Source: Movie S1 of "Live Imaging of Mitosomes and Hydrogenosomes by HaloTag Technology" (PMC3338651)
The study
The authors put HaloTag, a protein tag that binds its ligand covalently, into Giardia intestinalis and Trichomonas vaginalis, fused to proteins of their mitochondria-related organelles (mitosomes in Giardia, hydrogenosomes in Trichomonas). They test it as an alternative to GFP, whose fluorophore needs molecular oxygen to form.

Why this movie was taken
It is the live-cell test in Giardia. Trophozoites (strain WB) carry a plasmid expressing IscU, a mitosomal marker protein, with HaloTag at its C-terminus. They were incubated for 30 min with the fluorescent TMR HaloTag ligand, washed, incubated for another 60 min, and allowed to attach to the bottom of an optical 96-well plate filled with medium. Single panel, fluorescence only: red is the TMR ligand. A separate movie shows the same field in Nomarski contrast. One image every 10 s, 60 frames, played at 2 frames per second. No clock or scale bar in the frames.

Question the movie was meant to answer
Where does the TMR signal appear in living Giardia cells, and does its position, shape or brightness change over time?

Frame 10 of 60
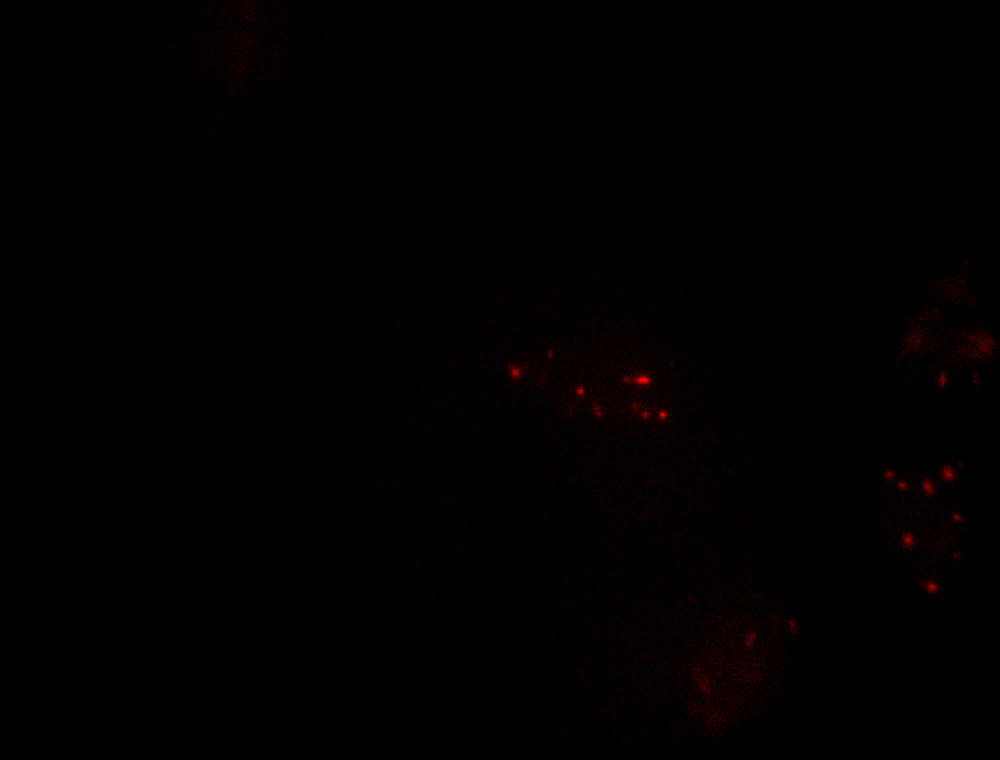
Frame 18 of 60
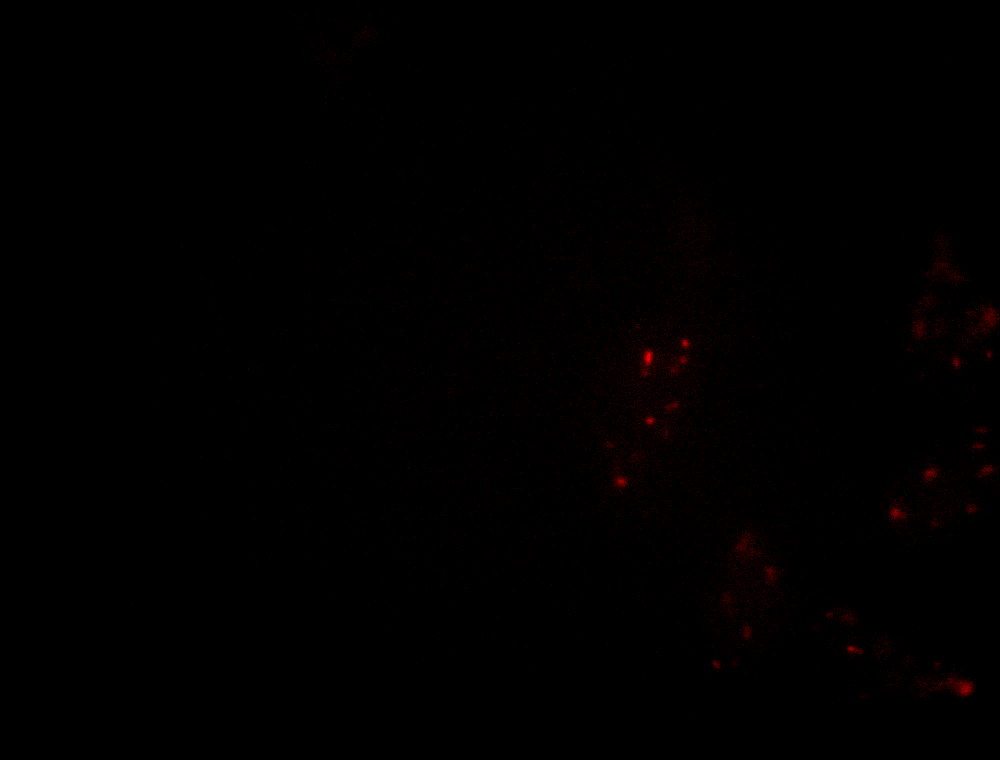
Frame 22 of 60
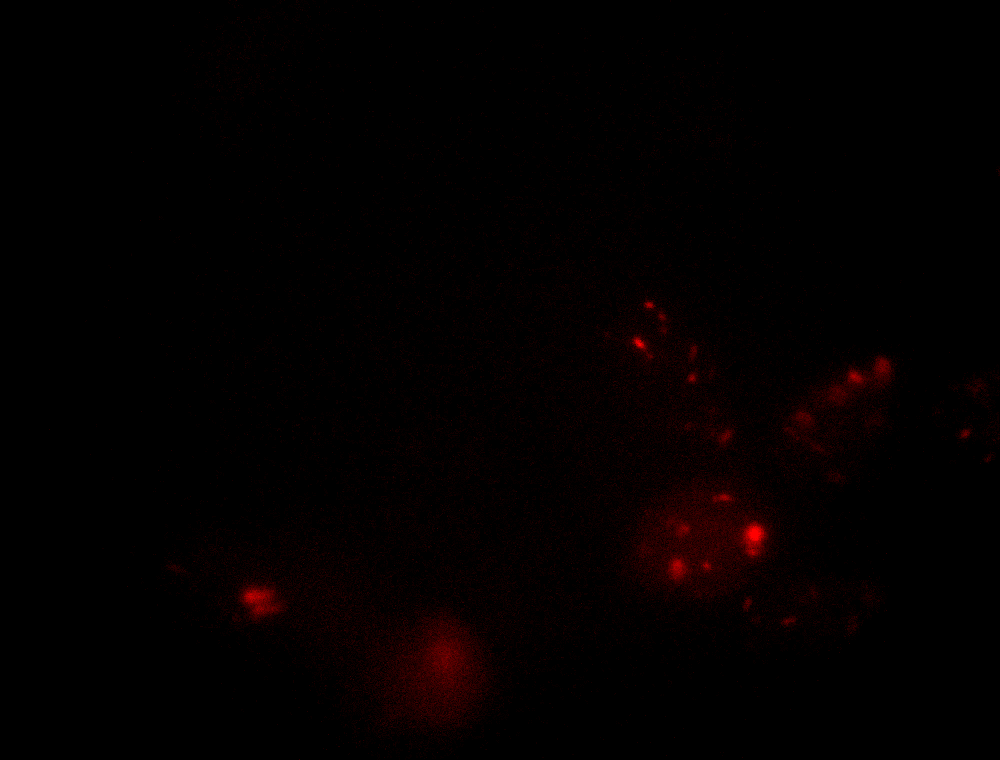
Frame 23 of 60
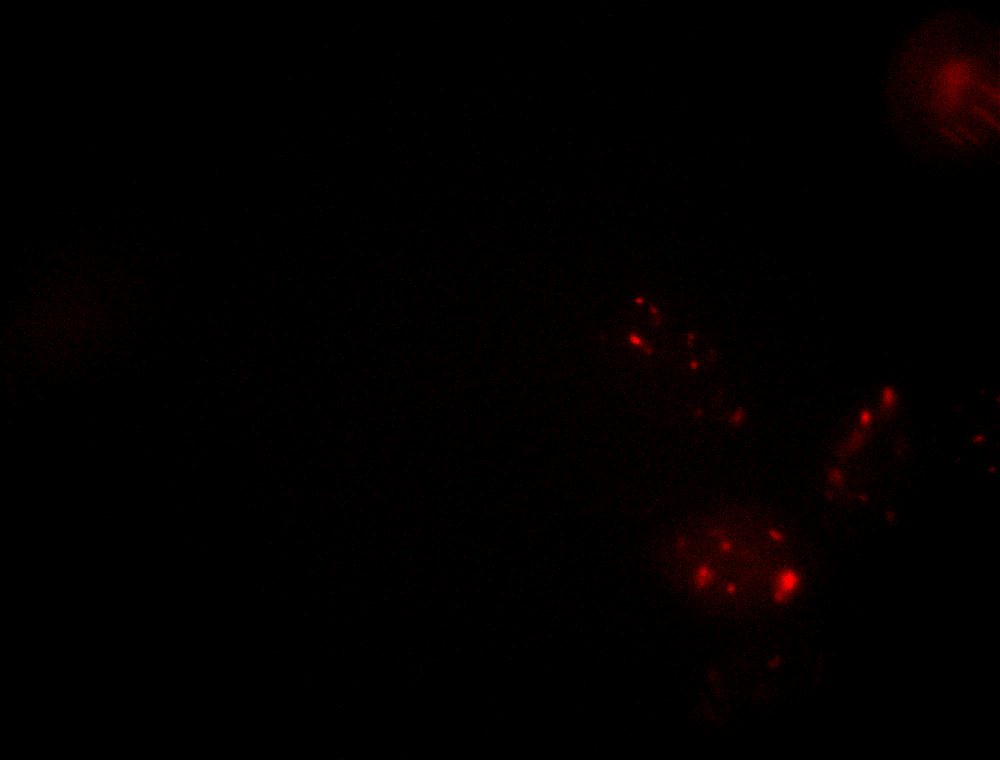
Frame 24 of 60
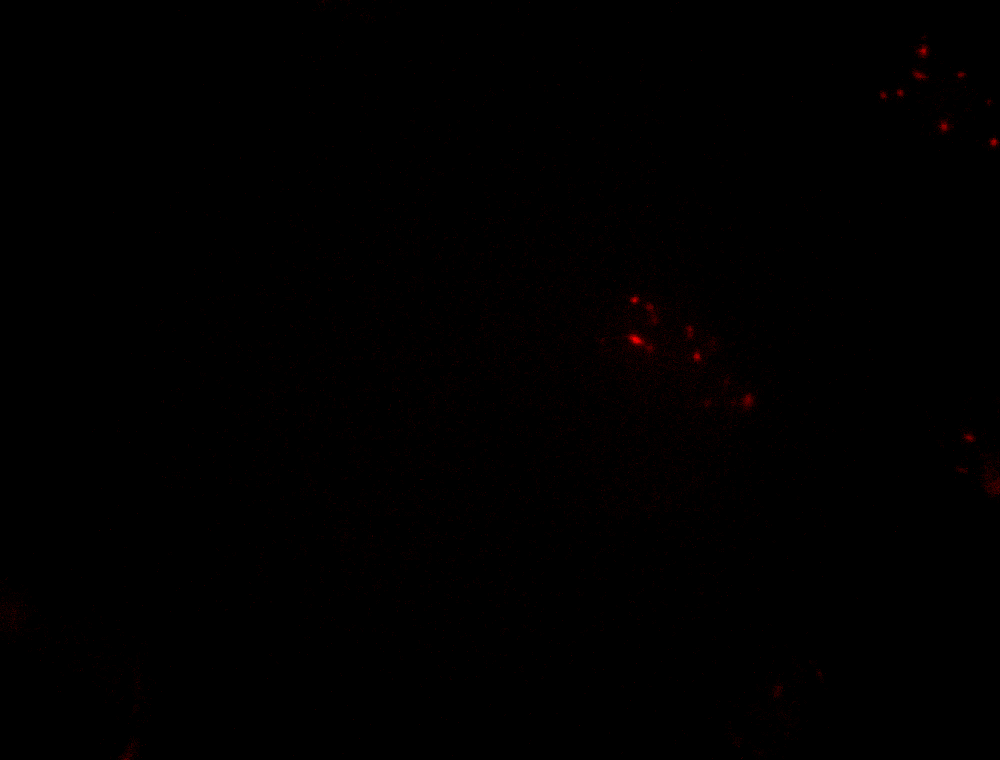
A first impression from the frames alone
One full revolution in discrete bursts, mostly in one direction, ending at the starting orientation. Seen: the line from the elongated focus to the tail-tip focus points left and slightly up (frame 1), down (17), down-right (22), up-right (25), nearly up (40), up-left (48), and left and slightly up again (59). In the image this is counterclockwise progress, with long rests between fast turns and only brief reversals. The pivot region moves by only a fraction of the cell length. Inference: random kicks from neighbours should not favour one direction. A built-in chirality, from asymmetric flagellar beating or the handed spiral of the ventral disc acting through partial grip, could rectify the motion like a ratchet. With one cell, chance or a local current remains possible. Several other cells here turn the opposite way, so a universal handedness is not supported. Stopping at the starting angle may be coincidence or may reflect a local surface feature.

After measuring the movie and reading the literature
Parasites turning in place, mostly counterclockwise
Over ten minutes one surface-bound Giardia cell made one full counterclockwise turn in bursts, and a neighbour without visible label, seen only in the companion movie, turned several times the same way, but a third, gliding cell turned the other way, so a built-in handedness is not shown.

What could not be tested comes first. A built-in ratchet needs an independent field, a flow control, known image orientation, fast imaging and cells with altered flagella or disc. None is available, and one gliding cell turned the opposite way.

A Giardia trophozoite grips a surface with its ventral disc and drives itself with eight flagella. The red mitosome dots serve as landmarks in the middle cell. Registering them to frame 1 shows that it turns once round, counterclockwise on screen, in ten minutes. It does so in bursts: about a third of the intervals hold 89% of the turning, with rests of up to 90 s. Nineteen of 21 appreciable steps go counterclockwise; the reversals are 16 and 49 degrees. A point near the elongated focus scatters by only 14 px while the tail sweeps a wide arc. The first reader's description stands, except that the full turn spans frames 1 to 60; from frame 10 it is about 344 degrees.

This cell alone is weak evidence for handedness: treating each burst as a coin flip gives p of about 0.04, for a cell chosen by eye. The Nomarski movie of the same field adds a second trophozoite, with no visible label, that pivots counterclockwise about 4.5 times by my reading (47 steps against 7). Automatic matching agrees frame by frame but, with gaps, secures only three turns or so. A third cell makes about one such turn, mostly by eye. So all three cells that completed a turn went the same way, which chance gives one time in four.

Against this, a labelled cell gliding through frames 27 to 30 turned clockwise by roughly 70 to 90 degrees, and a right-edge cell drifted 22 degrees clockwise. Large turns were not more frequent near detected neighbours, but a swimmer lay beside the cell just after one large turn, and contacts between 10 s frames are invisible. The second cell's motion is mainly a pivot about a point ahead and left of centre; forward drive is not separately shown.

I infer that these cells turn themselves while only partly sealed to the plate. Whether direction is chance, a trait of each cell, light damage or a shared handedness cannot be told. The disc is a left-handed spiral, but nothing here links it to turning.

The source paper prints the same cell at five angles in Fig 3A without comment. Rotational motility and skimming are already described for Giardia. What is left is a quantified, modest lead from one field.

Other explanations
(1) Knocks or drag from neighbours. For: f15-16 and f21-22 happen beside crowded cells; at f25 a bright out-of-focus swimmer lies beside A after the 65 deg turn. Against: a detected cell lies within 130 px in 3 of 10 large turns and 18 of 48 rests. But the template misses swimmers and contacts between 10 s frames, so the test is low-powered. About 20% as the main cause in A; unlikely for B's repeated turns. 
(2) Local current. Against: right-edge cells hold their angle (net -22 to +30 deg), A rests for 90 s while B turns, one glider turns CW. About 5%. 
(3) Self-driven turning whose direction is chance or a trait of each cell. For: A alone is only p=0.044 by episode; the CW glider. B shows one cell can be strongly one-sided, not that cells share a side. About 50%, my preferred reading of direction. 
(4) Light, oxygen or other damage giving lopsided beating. For: prolonged exposure is known to alter beating (PMC3150270). Labelling damage is unlikely for B. About 25%, overlapping (3). 
(5) Stage or image artefact: excluded by fixed background spots. 
(6) Preferred surface angle: final angle is within about 7 deg of the first rests in 1 cell; cannot be told from coincidence.

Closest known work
Nearest: PMC3150270 (opened by keyword). Same: staged attachment with skimming; it attributes rotational movement to the anterior flagella and forward movement to the ventral flagella, citing earlier work. Differs, and left as new: only the angle record of 1 cell over ten minutes and a many-turn, one-way pivoting neighbour; no turning direction is given in the passages read. 
PMC8986099 (opened) and PMC9089883 (opened): early-stage cells skim or stay put before full seal; no handed turning in the passages read. 
PMC3439489 (opened): the disc is a left-handed microtubule spiral; no link to turning in the passages read. 
PMC4438609 (abstract only): E. coli circles near surfaces, sense depending on surface properties; different organism and mechanism. 
Earlier Giardia video work cited by PMC3150270 could not be read here.

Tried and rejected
Gradient-threshold segmentation failed (merged blobs) and a full-resolution template run returned no numbers; both were replaced by a half-resolution template checked against mitosome-derived angles. My first reading that no cell turned clockwise was an effect of a 55 px linking limit and is withdrawn: a fast glider (f27-30) turned clockwise. My reading of B as forward gliding is narrowed to pivoting. Neighbour proximity showed no enrichment at large turns, with low power and missed swimmers. Searches returned no paper whose title or opening reports a Giardia turning direction; the search sees only titles and abstracts of open papers.

